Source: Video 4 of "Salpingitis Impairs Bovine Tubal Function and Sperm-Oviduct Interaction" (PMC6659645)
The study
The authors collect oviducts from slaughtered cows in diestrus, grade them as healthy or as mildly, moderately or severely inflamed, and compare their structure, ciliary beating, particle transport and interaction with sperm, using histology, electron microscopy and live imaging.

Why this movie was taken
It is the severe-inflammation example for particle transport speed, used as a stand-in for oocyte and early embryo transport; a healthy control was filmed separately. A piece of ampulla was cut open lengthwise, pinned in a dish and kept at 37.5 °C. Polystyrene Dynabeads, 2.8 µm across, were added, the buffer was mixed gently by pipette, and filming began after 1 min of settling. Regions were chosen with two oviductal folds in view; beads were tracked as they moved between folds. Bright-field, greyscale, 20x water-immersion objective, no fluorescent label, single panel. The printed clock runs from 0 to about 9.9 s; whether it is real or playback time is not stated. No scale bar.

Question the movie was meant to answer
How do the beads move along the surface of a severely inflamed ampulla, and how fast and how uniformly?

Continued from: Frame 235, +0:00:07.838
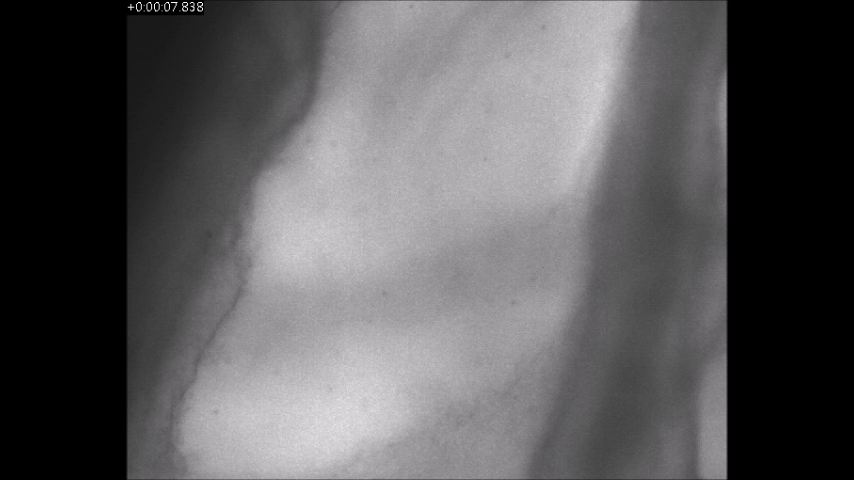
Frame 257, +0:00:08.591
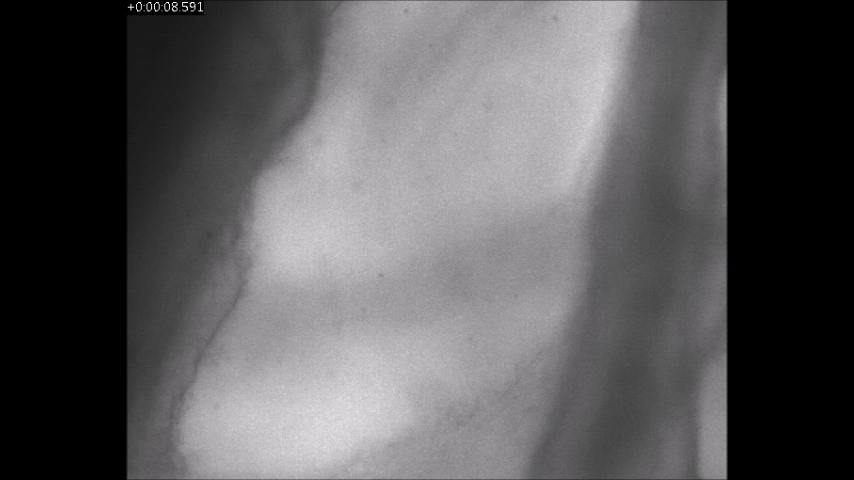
The inflamed fold keeps a steady flow whose direction differs between regions as much as its speed. The dark bead advances four to five widths without stalls, holding near 17 µm/s if the clock is real time. Its path angles slightly off the fold's long axis toward the sharp margin, while a bead on the upper fold moves nearly six widths diagonally toward the opposite groove. My description of the main stream as running along the fold was therefore too simple.

In the fast upper lane, the follower now outpaces the former leader, at roughly 38 against 29 µm/s, because the leader is braking toward the far end. The speed peak stays in one place while beads pass through it. Ciliated patches with different strengths and beat axes could shape the stream this way, but fluid fanning out over a curved fold could too.

Flow also turns sideways at both flanks: a bead by the upper sharp margin moves about three widths inward, and one near the opposite groove on the lower fold slides two widths toward that groove. One of the paired specks does not move at all. The bead at the lower sharp margin creeps one to two widths, and a dark speck in the groove beyond the margin stays fixed, perhaps held by mucus or part of the tissue. No bead visibly crosses between folds.

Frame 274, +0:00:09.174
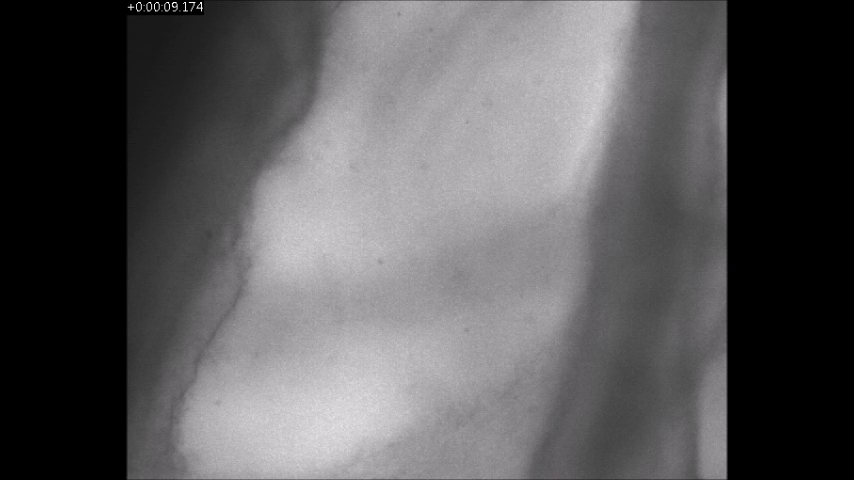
The inflamed fold still propels fluid without pausing, but its upper half carries beads in diverging directions. One bead travels between four and five widths diagonally toward the opposite groove (very roughly 21 µm/s if the clock is real time). Two nearer the sharp margin go about as far but veer slightly toward that margin. At the far end of the fold, a bead drifts about two widths toward the sharp margin with no forward gain, while another beside the upper sharp margin moves two widths the other way, inward. Neighbouring ciliary patches with different beat axes could cause this, as could flow fanning over the curved fold or differences in bead height.

The diagonal bead heads toward a blurred speck that also creeps along the fold, by about one width, so that speck is probably a bead in slow fluid or out of the focal plane rather than one stuck to the tissue. The dark bead gains three and a half widths, near 17 µm/s, so it shows no further slowing. The bead at the lower sharp margin shifts less than one width. No bead visibly crosses between folds.

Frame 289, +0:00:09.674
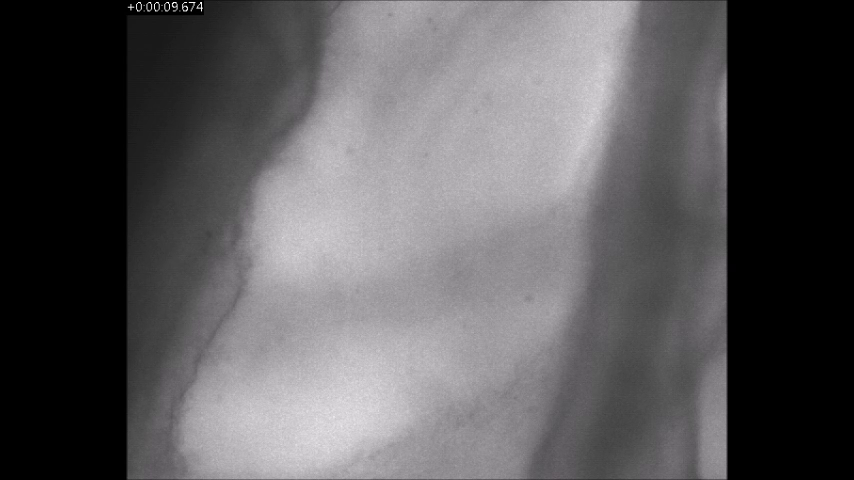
The inflamed fold is still driving fluid along its length, and beads on its upper half fan apart in an orderly way. The beads nearest the sharp margin gain about four widths and veer toward that margin. One farther inward gains about three, nearly lengthwise, while another still farther across moves three to four diagonally toward the opposite groove (roughly 20 µm/s if the clock is real time). A bead farther along, in the fast lane, covers seven (about 40 µm/s). Such a gradual change in heading fits viscous blending between differently oriented ciliary patches, or fluid spreading over a curved fold, better than abruptly opposed beating.

The dark bead gains a little over three widths, near 18 µm/s, so its earlier slowing was local rather than progressive sinking or trapping. Two beads entering at the fold's lower end move at 40–50 µm/s on the same diagonal that the dark bead took, so that fast inflow is also a lasting feature. At the far end, a bead again slides toward the sharp margin without forward gain.

Transport thus persists but is uneven. No bead visibly crosses between folds, and this field alone cannot show whether its speeds are reduced.

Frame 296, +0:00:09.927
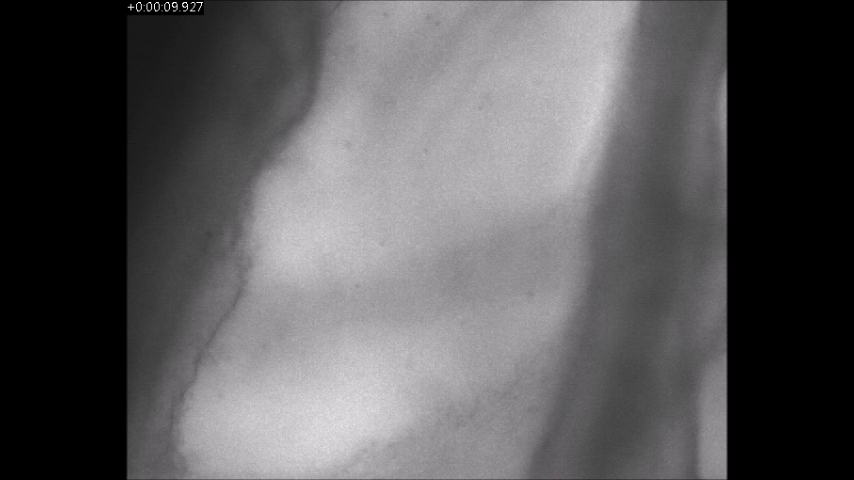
The inflamed fold keeps its fanning, uneven flow to the end. In this quarter-second, many beads that can be followed advance one to two bead widths, roughly 11–20 µm/s if the clock is real time, but one in the upper fast lane covers more than four (about 50 µm/s). On the upper fold, the bead nearest the sharp margin veers toward that margin, one farther inward moves less and nearly lengthwise, and one beyond it heads diagonally toward the opposite groove. Two close neighbours at the far end advance while separating slightly, so the divergence acts even over a short distance. The bead beside them slides toward the sharp margin without forward gain.

Residual ciliary beating, uneven in strength or axis, is the likeliest source, though fold curvature and bead height could still shape these paths. Defocus can enlarge a bead's image, so my bead-width speeds are only rough. Over the whole movie, transport persists in the main stream, while beside the opposite groove on the upper fold one bead slowed almost to a stop and another made a half turn. No bead is visibly carried between folds. Cilia loss, disordered beating and thick mucus cannot be separated from tracks alone.

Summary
In the ampulla, ciliated cells normally drive fluid and mucus, helping carry the oocyte and early embryo; in diestrous cows this bead flow runs toward the uterus (PMC4832340). Here the beads report that flow over a severely inflamed fold; the cilia themselves are not resolved. Gradual, one-way travel is clear by 0.67 s and continues in the main stream to 9.93 s, so residual ciliary beating probably drives it. The flow is very uneven. A typical bead moves at roughly 14 µm/s, but beads in a narrow lane on the upper fold accelerate to about 40, one reaches 65 (4.2–4.8 s), and beads enter the lower end at about 40–60. Beads beside the lower sharp margin drift inward, while near the opposite groove one makes a half turn (0.4–4.5 s) and another almost stops after about 5.5 s. The dark bead enters fast, slows to about 12 µm/s by 4.8–5.4 s, then quickens to about 17 after 7.2 s. Differing ciliary patches, fold-shaped flow and bead height could each contribute. Speeds take the apparent bead width as 2.8 µm, so absolute values may be off by a third or more. The clock is probably real, because it advances in twelfths of a second for about 10 s, like the recordings in a sister protocol (PMC4832340).

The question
The movie answers this largely. Most beads move continuously toward one end of the fold, but the middle 80% of tracked beads span about 4–23 µm/s. About a quarter travel more than 45° away from the mean direction, and one in ten runs partly against it. In the healthy control movie, measured the same way in image units, beads move about twice as fast, and only about 1% stray that far from the mean direction. That fits slower, less coherent transport in severe inflammation, but it is one field from each condition, the magnification is assumed equal, and the healthy field is sharper and holds more beads. Other work does not agree on the effect of inflammation: two hours of bacterial lipopolysaccharide speeded bead transport in bovine ampulla (PMC4832340), and a later paper states that inflammation does not alter it (PMC7536416). No bead visibly crosses between folds, though out-of-focus beads in the dark grooves could be missed.

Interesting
First, the flow pattern is fixed in space. Two beads that passed along the same upper-fold path about five seconds apart both sped up from about 17 to 39 µm/s and then slowed to about 21 at the same places. I am confident of the pattern, less of its cause; strong local ciliary patches or fold shape could set it. In human bronchial cultures, beat orientation does shape curved flow (PMC5799192). High-speed imaging of beat direction at the same site would test it.

Second, a small bead slides sideways across the dark bead's path at about 5.7 s and emerges on its other side. Two headings at one place suggest layered flow, so bead height must explain part of the unevenness. I am fairly sure of the crossing; depth-resolved tracking would settle the layering.

Third, fluid seems to stagnate or turn at the fold's flanks. A bead beside the lower sharp margin creeps at about 4 µm/s between 4.76 and 9.93 s, against roughly 15 for the dark bead, and one near the opposite groove on the upper fold all but halts. Sparse cilia, thick mucus, opposing flow or closeness to the epithelium could each do this. Only a speck in the groove beyond the sharp margin stays fixed throughout, and it may be tissue. Staining the same site for cilia and mucus would help.

